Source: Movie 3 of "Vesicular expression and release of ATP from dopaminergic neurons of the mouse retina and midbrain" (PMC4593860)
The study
The authors ask which retinal and brain cells carry VNUT, the transporter that loads ATP into vesicles, and whether it has a role in ATP signalling. For live imaging they freshly dissociate retinal cells from adult C57BL/6J mice.

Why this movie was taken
It is one of two example recordings of the depolarizing treatment; other recordings used saline alone or high potassium with cadmium. Red is VNUT antibody labelling (Alexa 594 secondary), applied to the living cells. Green is quinacrine, a fluorescent marker for ATP-containing vesicles. Single-panel confocal view, 63x oil objective with 7x zoom, chamber at 37°C. 55 mM potassium saline (high potassium, low sodium) is added at about 31 s; adding volume can slightly shift focus. The printed clock runs from 0 to 45.7 s over 119 frames, about 0.39 s apart if evenly spaced. Scale bar 7.5 µm.

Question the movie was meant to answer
Does the quinacrine signal near the cell membrane change after the high-potassium solution is added, and if so, how, where and how soon?

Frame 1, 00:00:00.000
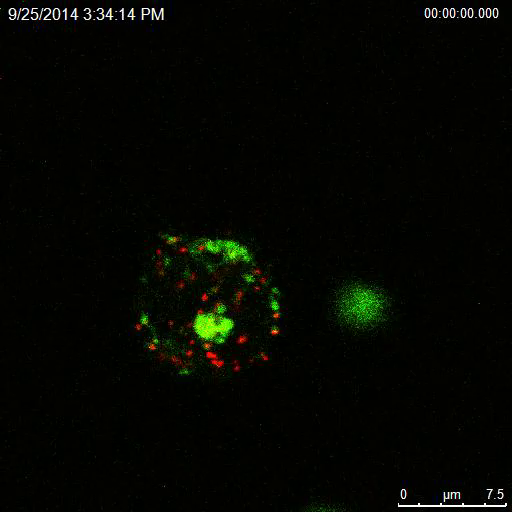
A dissociated retinal cell, about 10 µm across and rounded up without evident processes, is resting before stimulation with its quinacrine stores still loaded. Its type cannot be told from this frame. In cells that release ATP by exocytosis, a vesicular proton pump acidifies the vesicle and VNUT uses the resulting membrane potential to bring ATP in. Quinacrine, a weak base that binds ATP, collects in such vesicles but can also collect in other acidic compartments such as lysosomes.

Here quinacrine fills a large cluster inside the cell, a thick patch under one stretch of membrane, and small puncta around the rest of the edge. The interior cluster may be a reserve or lysosomal pool, while the edge puncta are better placed for release. VNUT antibody marks many separate puncta at the edge and within the cell, only some overlapping quinacrine. Because the antibody met living cells, it probably bound VNUT exposed at the surface or was taken up during membrane recycling. The neighbouring body has diffuse quinacrine and no clear VNUT, probably a cell out of focus.

High potassium should depolarize the cell and open any voltage-gated calcium channels. If calcium then drives vesicle fusion, quinacrine should drop at membrane sites.

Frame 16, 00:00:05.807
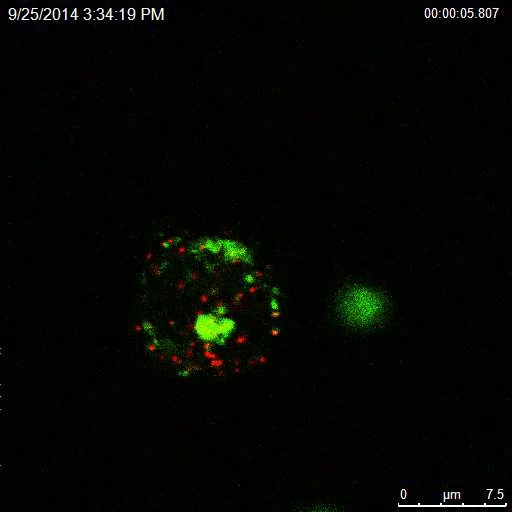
The resting cell keeps its quinacrine stores over these first 6 s, with no sign of release: the interior cluster, the patch under the membrane and the puncta along the edge facing the neighbour stay loaded and nearly in place. This steadiness suggests that spontaneous release and bleaching are slow, and it gives a baseline for the high-potassium response. Stationary edge puncta may be held by cortical actin or docked at the membrane, though single vesicles are too small to resolve here.

Some VNUT-labelled puncta are more mobile. One beside the membrane patch appears to shift gradually by up to about 1 µm, while the quinacrine punctum next to it barely moves, so the two are probably separate structures. Diffusion of a labelled organelle, or of antibody-clustered VNUT in the membrane, could explain this; slow rolling of the cell is less likely because the interior cluster stays put.

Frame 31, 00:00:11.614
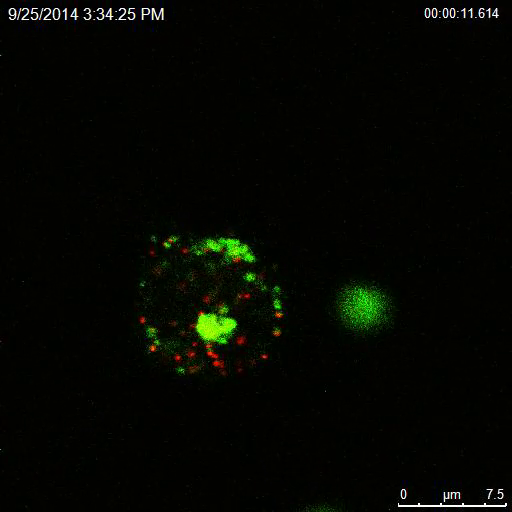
The unstimulated cell still holds its quinacrine stores, extending the quiet baseline to nearly 12 s. The interior cluster stays filled, and the edge puncta facing the neighbour persist in the same order, so there is no sign of membrane release. The patch under the membrane looks brighter and more granular, especially at its end toward the neighbour. It is probably a crowd of closely packed organelles, seen more clearly as focus drifts slightly; six seconds of new ATP loading is a less likely cause.

VNUT-labelled structures continue to move separately from these stores. One between the patch and the interior cluster shifts inward by about 0.6 µm and ends beside another VNUT punctum, while one on the far side creeps a similar distance along the cell edge. Their differing directions argue against simple drift of the whole cell. Slow diffusion or short-range transport of labelled organelles could explain the first, and lateral movement of antibody-bound VNUT in the membrane the second.

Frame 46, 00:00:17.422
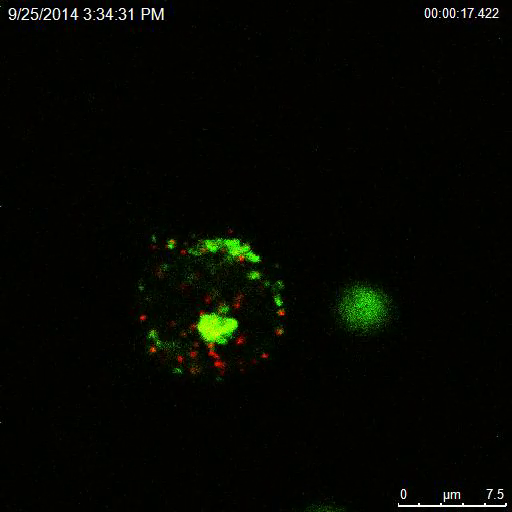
The cell shows no sign of release after 17 s without stimulation: the interior quinacrine cluster, the patch under the membrane and the edge puncta facing the neighbour all stay loaded. The patch is in fact nearly a quarter brighter than at the start while many VNUT puncta have dimmed, which fits slow focus drift better than new ATP loading. The drift also means that this baseline cannot show how small bleaching or slow release is.

The facing-edge puncta and the near end of the patch shift by about 0.2–0.4 µm, partly outward and partly along the edge toward the patch, while the interior cluster moves under 0.1 µm and the neighbour hardly at all. They probably ride on the same cortex as the cell settles or turns slightly.

Two sites on that edge carry both VNUT and quinacrine and keep both labels as they shift, making them good candidates for VNUT-bearing ATP stores, although confocal overlap cannot prove a shared vesicle. In contrast, the two VNUT puncta that met above the interior cluster rearrange within about 1–1.5 s, one swinging roughly 0.6 µm around the other. Loosely tethered organelles moving by diffusion or a brief transport step could do this.

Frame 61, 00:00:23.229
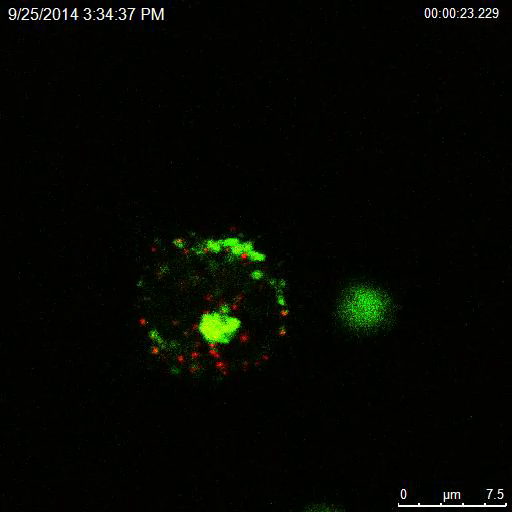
The cell still shows no release at 23 s, about 8 s before potassium is due: the interior quinacrine cluster, the membrane patch and the edge puncta facing the neighbour all stay loaded. The patch is now about a third brighter than at the start, and the in-focus part of the cluster has grown by about a fifth, while VNUT puncta have become fewer. A slow change of depth would do all three, so the baseline is quiet but not optically flat. One faint punctum at the far end of the patch's edge fades, more likely by leaving the focal plane than by fusing.

The stores are slowly carried toward the neighbour. The near tip of the patch advances about 0.35 µm, the rest of the patch and the facing edge about 0.2–0.25 µm, the interior cluster about 0.15 µm and the opposite edge least, while the neighbour barely moves. This gradient suggests the cell is settling, rolling slightly or changing shape on the glass, rather than transporting individual vesicles. A small loss of membrane signal after potassium could therefore come from motion alone.

Both facing-edge sites keep VNUT and quinacrine together, as does another beside the patch as it shifts, consistent with shared or tightly associated organelles. The VNUT pair above the interior cluster dims, as more of the cell's VNUT puncta do.

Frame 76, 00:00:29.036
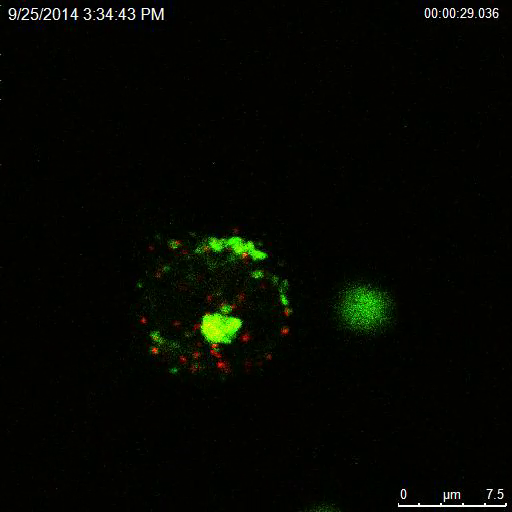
The cell reaches the end of its unstimulated baseline with its quinacrine stores intact: about 2 s before potassium is due, the interior cluster, the membrane patch and the chain of puncta on the facing edge all remain loaded. Spontaneous release large enough to empty these stores is therefore not evident over 29 s.

The facing edge creeps another 0.2 µm or so toward the neighbour and the interior cluster about half as far, while the opposite edge hardly moves. This uneven motion continues the earlier trend and fits slight spreading or rolling better than whole-cell drift.

At the lower of the two facing-edge sites carrying both labels, quinacrine falls by about a third while VNUT persists. A single fusion could separate the labels this way, but the signal is faint and flickers, so a small shift relative to the focal plane is at least as likely. Happening before potassium, it shows that one dimming punctum cannot by itself be taken as evoked release.

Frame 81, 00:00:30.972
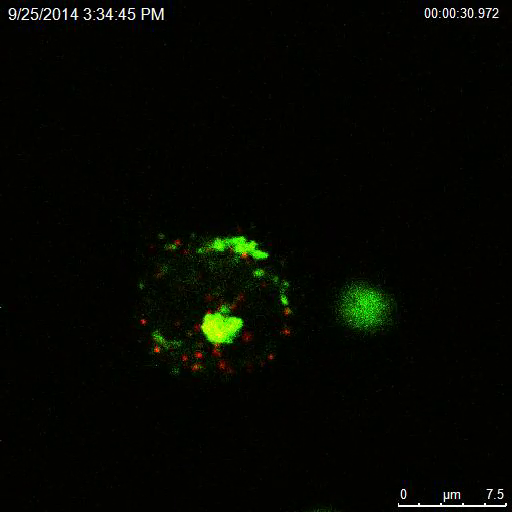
The cell has not visibly responded as potassium reaches the chamber: the interior cluster, the membrane patch and the facing-edge chain remain loaded with quinacrine. This is effectively the last pre-response state. Depolarization and calcium-channel opening can take only milliseconds once potassium rises at the membrane, but the added solution must first mix and reach the cell, and emptying enough vesicles to dim these stores could take longer. The lack of change therefore does not argue against evoked release.

A faint quinacrine punctum on the edge farthest from the patch dims and blurs slightly, no more than the baseline flicker. The upper double-labelled site on the facing edge keeps both markers, while the lower remains mainly VNUT.

Most structures creep about 0.1 µm toward the neighbour, now including several on the opposite edge, so slight movement of the whole cell probably adds to the earlier spreading or rolling. Later losses should be judged against this motion and any focus shift from the added volume.

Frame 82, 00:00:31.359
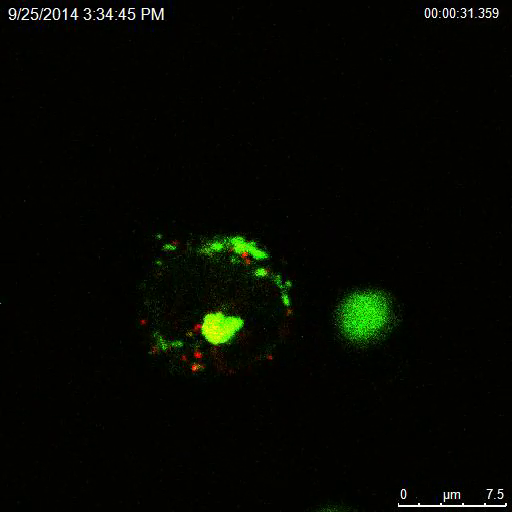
The cell is disturbed as potassium arrives but shows no net loss of quinacrine near its membrane. Within one 0.4 s frame it is probably being sampled at a different depth, because structures appear and disappear together in both labels. Many VNUT puncta around the interior cluster vanish or blur, while a second one appears beneath the membrane patch. The facing-edge chain gains about 30% in quinacrine signal and the punctum beside the patch about 45%, whereas a small punctum on top of the interior cluster is lost.

In this same frame a gap begins to open in the membrane patch: the bridge between its two groups drops from about three-quarters to half of their brightness. Fusion of vesicles there could do this, but arriving with so many other changes it is more simply a part of the patch leaving the section. The two double-labelled sites on the facing edge also dim, the lower one almost completely, and lose VNUT along with quinacrine. Fusion should release quinacrine but leave antibody-bound VNUT in the membrane, so focus explains these losses better.

The neighbour brightens, covers about a third more area and shifts by about 0.6 µm, so it has been pushed as well as resampled. Potassium may already be depolarizing the membrane, which these labels do not report. This shifted view is the fairer starting point for judging later loss.

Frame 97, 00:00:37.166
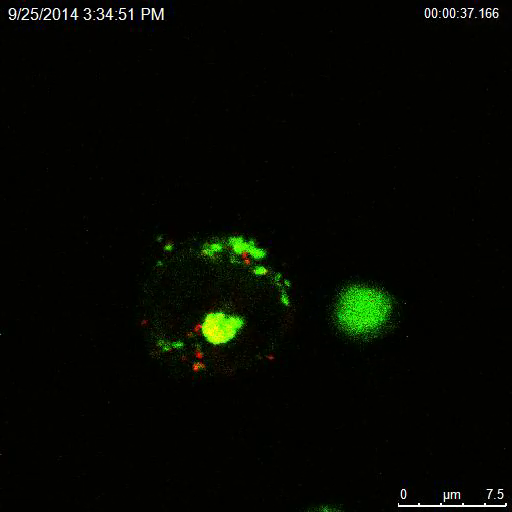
The potassium-treated cell, presumably depolarized by now, holds almost all its membrane-near quinacrine through the first 6 s. Summed around the edge, the signal falls by only about 3% after the depth change. The facing-edge chain loses about a tenth and keeps its separate spots, the membrane patch keeps its total, and the deposits on the opposite edge are unchanged. The interior cluster also stays loaded, though it is bright enough to hide a modest loss.

The clearest local change is in the patch, where the gap that opened on arrival deepens over about 2–3 s, from roughly half to a third or so of the brightness beside it, and persists. Calcium-triggered fusion of a few vesicles there would fit. However, the inner group beside the gap gains slightly as the bridge dims, so small rearrangement or further drift fits equally well.

The upper double-labelled site on the facing edge disappears by about 34 s, losing VNUT and quinacrine together, and VNUT around the edge falls by about as much as quinacrine. Neither pattern is specific to release. The neighbour rocks back and forth by a few tenths of a micrometre, so the added solution is probably still moving. Any release so far is too small to separate from these effects.

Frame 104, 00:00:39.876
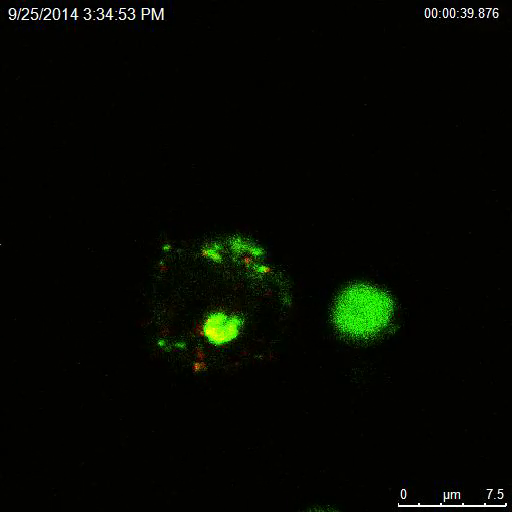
The potassium-treated cell dims around much of its edge 6–9 s after addition, but quinacrine and VNUT fade together, so a second change of depth is more likely than a wave of fusion. Over about 2.5 s the facing-edge chain loses a third of its quinacrine signal and blurs into haze. The outer part of the membrane patch dims by a similar amount, and the opposite-edge deposits by about a quarter. Summed near the membrane, quinacrine falls by nearly a fifth, and VNUT by the same fraction.

Calcium-triggered fusion of the vesicles closest to the membrane could empty these places and spare deeper stores. But freed quinacrine should diffuse away almost at once, whereas the lingering haze looks like organelles slipping out of focus, and antibody-bound VNUT should not fade with a released dye. The VNUT pair beneath the patch blurs too, the interior cluster's in-focus area shrinks slightly as its notch deepens, and the neighbour's area grows by about a fifth. In contrast, the patch's inner group and the punctum beside it keep their full signal, so the loss is not general to all membrane-near stores.

The timing is compatible with evoked release, but the amount lost cannot be read as ATP released.

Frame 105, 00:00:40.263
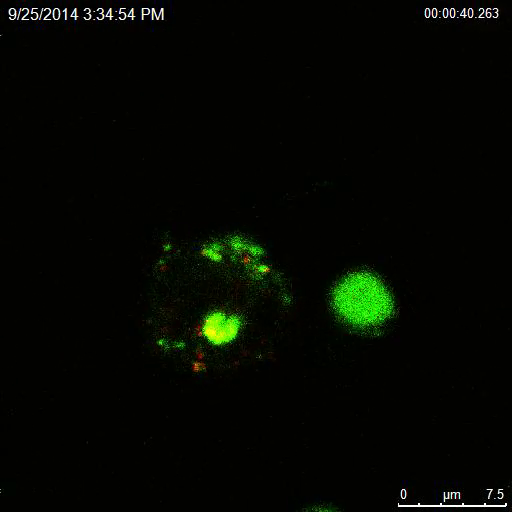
The potassium-treated cell shows no clear further quinacrine loss in this 0.4 s: both groups of the membrane patch, the punctum beside them and the interior cluster stay loaded and within 0.05 µm of their places. Slight dimming of the opposite-edge deposits and the facing-edge haze is the tail of the slow fade, so any release is not a synchronous burst here, though single-vesicle fusions would be missed.

The neighbour, in contrast, jumps about 0.75 µm along the side of the cell without much change in size, and its dim fringe changes position, so it may also be turning. Active crawling is far too slow for this. It held still before potassium and has rocked since, so it is probably a loosely attached body pushed by residual flow from the added solution, while the labelled cell stays attached.

Because the neighbour moves independently, its position says little about focus inside the cell. The joint blurring of VNUT puncta and quinacrine within the cell is the better evidence for a depth change.

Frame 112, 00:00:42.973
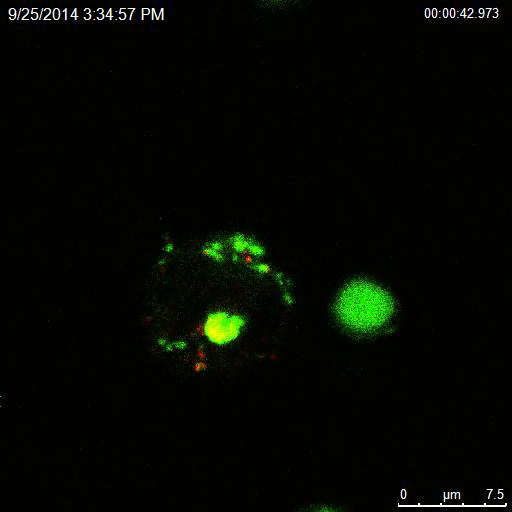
The potassium-treated cell regains much of the membrane-near quinacrine signal it seemed to have lost, so those organelles had probably not emptied. From about 40.5 to 42 s the facing-edge chain returns from haze to distinct spots along the same stretch of edge, reaching about four-fifths of its 37 s signal, and the outer patch recovers its earlier brightness. VNUT around the edge rises with it, the VNUT puncta beneath the patch and below the interior cluster sharpen, and the cluster's notch partly fills, as expected if the cell moved back toward the focal plane. Replacement by new vesicles, or reloading with ATP and quinacrine, would be unlikely to restore the same sites within a second or so.

Most of the fading that peaked near 40 s was therefore not fusion. The gap between the two patch groups remains, so limited release there is still possible.

The neighbour slides back about 0.4 µm, mostly within the first frame, and then stays within 0.05 µm of almost exactly where it lay before potassium. Such a return suggests a tethered body swinging in flow that is now dying down.

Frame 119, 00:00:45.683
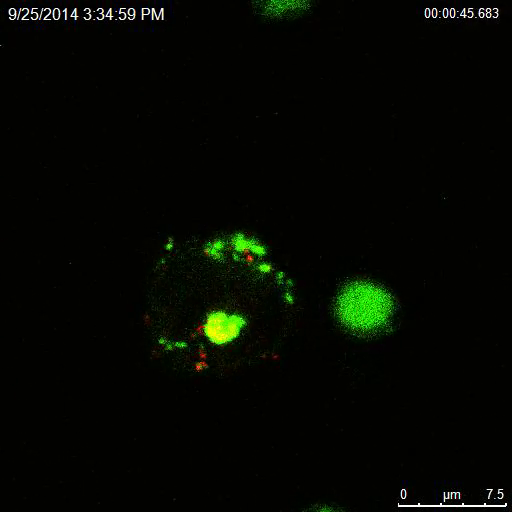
The potassium-treated cell ends the recording, about 14 s after addition, with its membrane-near quinacrine stores not only steady but still regaining signal. The facing-edge chain brightens by a further sixth, to near its 37 s level and above its level before potassium, and the patch also gains. The chain, the opposite-edge deposits and both patch groups hold their places to within about 0.1 µm, and the interior cluster stays loaded. Sites that return to full brightness almost certainly never emptied.

Summed around the edge, quinacrine is now only about 6% below its level just before potassium, while VNUT is about a fifth lower. Since fusion should remove quinacrine rather than bound antibody, this small deficit is no evidence of release by itself. The gap in the membrane patch is still open, so it remains the only lasting candidate for local fusion, though rearrangement or a lasting change in optical section could equally explain it.

The neighbour has stopped moving, consistent with flow dying away, although another body drifts further in at the field edge. In this cell any loss is small and peripheral; telling calcium-dependent release from movement would need control of depth as well as saline and cadmium recordings.

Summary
In cells that release ATP by exocytosis, a proton pump energizes vesicles, VNUT loads ATP, and depolarization opens calcium channels that trigger fusion. Quinacrine marks the ATP-rich or acidic stores. It should leave those that fuse, though this movie reports neither voltage, calcium nor ATP itself.

The dissociated retinal cell kept an interior cluster, a membrane patch and small edge puncta loaded through the 31 s baseline, while its stores crept toward the neighbour by settling, rolling or spreading. The patch brightened by about 40% as VNUT puncta thinned out, a sign of slow focus drift. When potassium arrived, many structures in both labels changed within one frame (31.0–31.4 s), most likely a depth shift, and a gap opened in the patch in that same frame and deepened over 2–3 s. Near-membrane quinacrine then held until 37 s, fell by about a fifth by 40 s together with VNUT, and recovered from 40.5 s. By 45.7 s it was about 6% below its level before potassium, the patch was still divided and the interior cluster still loaded.

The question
Partly answered. Quinacrine near the membrane does change after potassium, but little of the change can be assigned to release. There is no immediate net drop: the edge total is unchanged in the first second and about 3% lower at 35–37 s. The wider fading at 38–40 s reversed at the same sites, and VNUT faded with it, which argues for focus. The most durable change is the gap in the membrane patch, which began in the frame of the depth shift and stayed open to the end. Local calcium-triggered fusion could explain it, but so could rearrangement or a lasting change in optical section.

The companion recordings show why depth matters. In the saline cell neither label steps when solution is added. In the other potassium cell, edge quinacrine drops about a fifth in one frame, but VNUT drops as much and a bystander body enlarges at once. In the cadmium cell, edge quinacrine and VNUT drift down and up together by about 20% with calcium channels presumably blocked. In other neurons, potassium does cause abrupt loss of single quinacrine-loaded vesicles, and the loss is incomplete (PMC5744399), so partial, peripheral release here is plausible but not shown.

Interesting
First, the two facing-edge sites carrying both VNUT and quinacrine vanish at 31.4–33.7 s and never return. They look like good candidates for fusion, but each loses both labels together, the lower one within the frame of the depth shift, so leaving the section is the simpler reading (moderate confidence). Fast z-stacks with a pH-sensitive VNUT tag, with and without cadmium, would test this.

Second, the interior cluster stays loaded after potassium and carries VNUT signal. Signal bleed-through is unlikely to account for all of it, since the cluster has about four times the neighbour's VNUT-channel signal at similar quinacrine brightness, though quinacrine saturates there. It may be a reserve or lysosomal store: quinacrine can label lysosomes (PMC4750035), and VNUT is found in lysosomes of cerebellar neurons, where unresponsive quinacrine stores were also proposed to be lysosomes (PMC5744399). Confidence is moderate that it does not respond and low on identity. A lysosome marker, single-dye controls and bafilomycin would help.

Third, the neighbour remains diffusely labelled even when brighter and better defined, at about 4 µm across. It swung by up to 0.75 µm between frames after potassium and came back to where it started, so it is loosely tethered. It may be a small or damaged soma whose quinacrine binds DNA, which the dye does strongly (PMC9134496) (low confidence). A viability dye and a nuclear stain would tell.

